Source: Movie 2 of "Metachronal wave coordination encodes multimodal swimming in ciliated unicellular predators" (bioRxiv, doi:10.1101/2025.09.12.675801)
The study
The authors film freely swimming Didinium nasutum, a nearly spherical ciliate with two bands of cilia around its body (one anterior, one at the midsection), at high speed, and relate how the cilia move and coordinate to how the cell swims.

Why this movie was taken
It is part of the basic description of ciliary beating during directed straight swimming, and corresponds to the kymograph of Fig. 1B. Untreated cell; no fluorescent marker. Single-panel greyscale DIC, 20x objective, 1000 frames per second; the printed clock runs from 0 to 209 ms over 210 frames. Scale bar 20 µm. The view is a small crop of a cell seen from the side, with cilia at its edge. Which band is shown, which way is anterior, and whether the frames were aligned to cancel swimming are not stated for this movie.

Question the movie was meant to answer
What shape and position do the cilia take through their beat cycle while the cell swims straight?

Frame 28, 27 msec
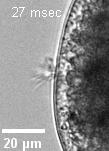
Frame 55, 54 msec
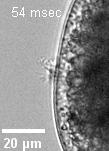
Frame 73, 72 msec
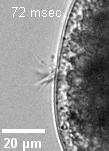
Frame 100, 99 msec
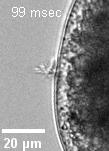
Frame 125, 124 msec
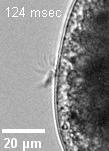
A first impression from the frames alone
Three ciliary groups sit about a third of a beat apart, so the faintest group may lead the sharp one from the other side of the focal plane. Frames: the sharp group crosses perpendicular at about 20, 60, 99, 141 and 179 ms. A dark, compact defocused group crosses at about 35, 112, 154 and 193 ms. A fainter group stands near perpendicular at about 47 ms, and a thin straight line does so at 167 ms, roughly another 12-13 ms later. Three lags of about 13 ms fill the 39-40 ms beat, so a group two thirds of a beat late is also one third early. The notes treat the faint group as next in line behind the dark one. It could instead lie on the opposite side of focus and precede the sharp group. The two defocused groups look different (one a dark compact bundle with a bright flank, the other thin faint fringes), as opposite signs of defocus might look. Inference: if so, the contrast carries the direction of the metachronal wave, which the notes call unreadable. Either way, much of a wavelength may fit in the depth over which cilia project past the cell edge, suggesting a short wave around the girdle.

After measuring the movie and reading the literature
Blurred cilia may lie either side of focus
In one side view of a swimming Didinium, three sets of girdle cilia swing past in a fixed order in each beat, but the film cannot settle whether the faintest set is a third of a beat early or two thirds late, and the short travelling wave behind it was already measured in the paper.

What cannot be settled comes first. Placing each group in depth needs a focus series or two focal planes, and neither exists in these files. The nearest substitute, whether the order of dark and sharp groups swaps between the cell's two edges and after wave reversal in Movie 8, came out against reading direction from contrast: dark led in 0 of 3 events at the forward right edge, lagged in 0 of 3 at the reversed right edge, and led in 2 of 5 at the reversed left edge. Focus and tilt differ between edges, so this is not decisive.

What is seen is firm for one cell. Didinium beats its girdle cilia from front to back while a metachronal wave runs around the body, and Movie 2 looks along the girdle at one edge. A crisp group crosses perpendicular in 5 of 5 beats, 40 ms apart, and a dark compact group follows 8-12 ms later in 5 of 5. A faint group recurs in all five beats; in the 4 complete cycles it sits at phase 0.65-0.70 with a contrast gap either side. The intervals are about 10, 17 and 13 ms, so "thirds" is only approximate.

Is the faint group early by one third or late by two thirds? Line width favours early: in 4 of 5 events its lines are narrower than in any dark event, the fifth ties, and matching contrast and noise does not remove this. But spread cilia look finer than bunched ones at any depth. Reach beyond the edge, which looked supportive, is neutral: moving the assumed focus 4 um off the equator lets both orders fit. I give early 0.5, late 0.25, and bunching or discrete rows 0.25. In Movie 8, dark bundles open into sharp cilia in 2 reversed strokes, so darkness partly reports bunching.

The repeat elsewhere is weak: at one edge of one other cell dark follows sharp three times, but with unassigned extra peaks.

The biology behind the inference is already printed. The paper reports a 24 um dexioplectic wave; I count 14 crests in Movie 4. Several phases must therefore overlap in a side view. Fig. 1B plots these streaks without discussion. Which physical side is upstream follows only if camera handedness is the same across movies, which is assumed.

Conclusion: a real pattern in one cell, ordinary in cause, with the proposed reordering plausible but unproved.

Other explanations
(a) Faint group downstream, two thirds of a beat late. For: fits the reach equally well if focus is about 4 um off the equator. Against: fine lines in 4 of 5 events. Probability about 0.25.
(b) Bundle state or discrete rows rather than depth order: dark = bunched cilia or cilia pointing along the sight line; faint = spread cilia. For: in Movie 8 a dark bundle opens into sharp cilia in 2 reversed strokes viewed; gaps between groups in 4 of 4 cycles suggest clumps rather than a smooth continuum. Not tested: row positions, and spin (about 9 um of surface per beat by the paper's 4.5 rad/s, inferred). Probability about 0.25 as the main explanation.
(c) Contrast sign alone gives near/far and so wave direction. Against, in three ways: faint has no opposite bright core (about -0.7 to +3.7); Movie 8 right edge forward, dark should lead sharp but leads in 0 of 3; right edge after reversal it should lag but lags in 0 of 3 matched pairs (-3, -1, -2 ms); left edge after reversal it should lead, and leads in 2 of 5, ties in 2, lags in 1. Pairs matched by me to the nearest peak; tilt and focus differ between edges, so this is against but not decisive.
(d) Noise, duplicates or drift: rejected.

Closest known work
Nearest, opened: the source preprint 10.1101/2025.09.12.675801. Same cell and wave; it measures wavelength and direction by other views and does not assign the blurred groups. PMC12517402, opened for passages only: 3D path of a bead on a Tetrahymena ciliary tip by 3D tracking; depth is measured, but for one cilium, and the search for metachronal and defocus returned reference-list hits only. Search listings only, not opened: PMC7017328 (Stentor), PMC9940908 (zebrafish). Five searches found no other Didinium paper on this. The paper's ref. 26 was not read. Left as new: only the repeatable three-phase timing in one cell and an unproved depth assignment.

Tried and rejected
Reach as evidence for "upstream": withdrawn; focus 4 um off the equator makes both orders fit, and dark images scaled to faint contrast reach only 9.7 um, so reach does not separate faint from dark. The first reach measure with fixed base was biased by drift. Contrast swap in Movie 8: against. Movie 3 fan kymographs: swamped by the cell-edge halo. Left-edge reversed beating in Movie 8 shows essentially one group per stroke in the 3 strokes viewed, so three groups are not universal.

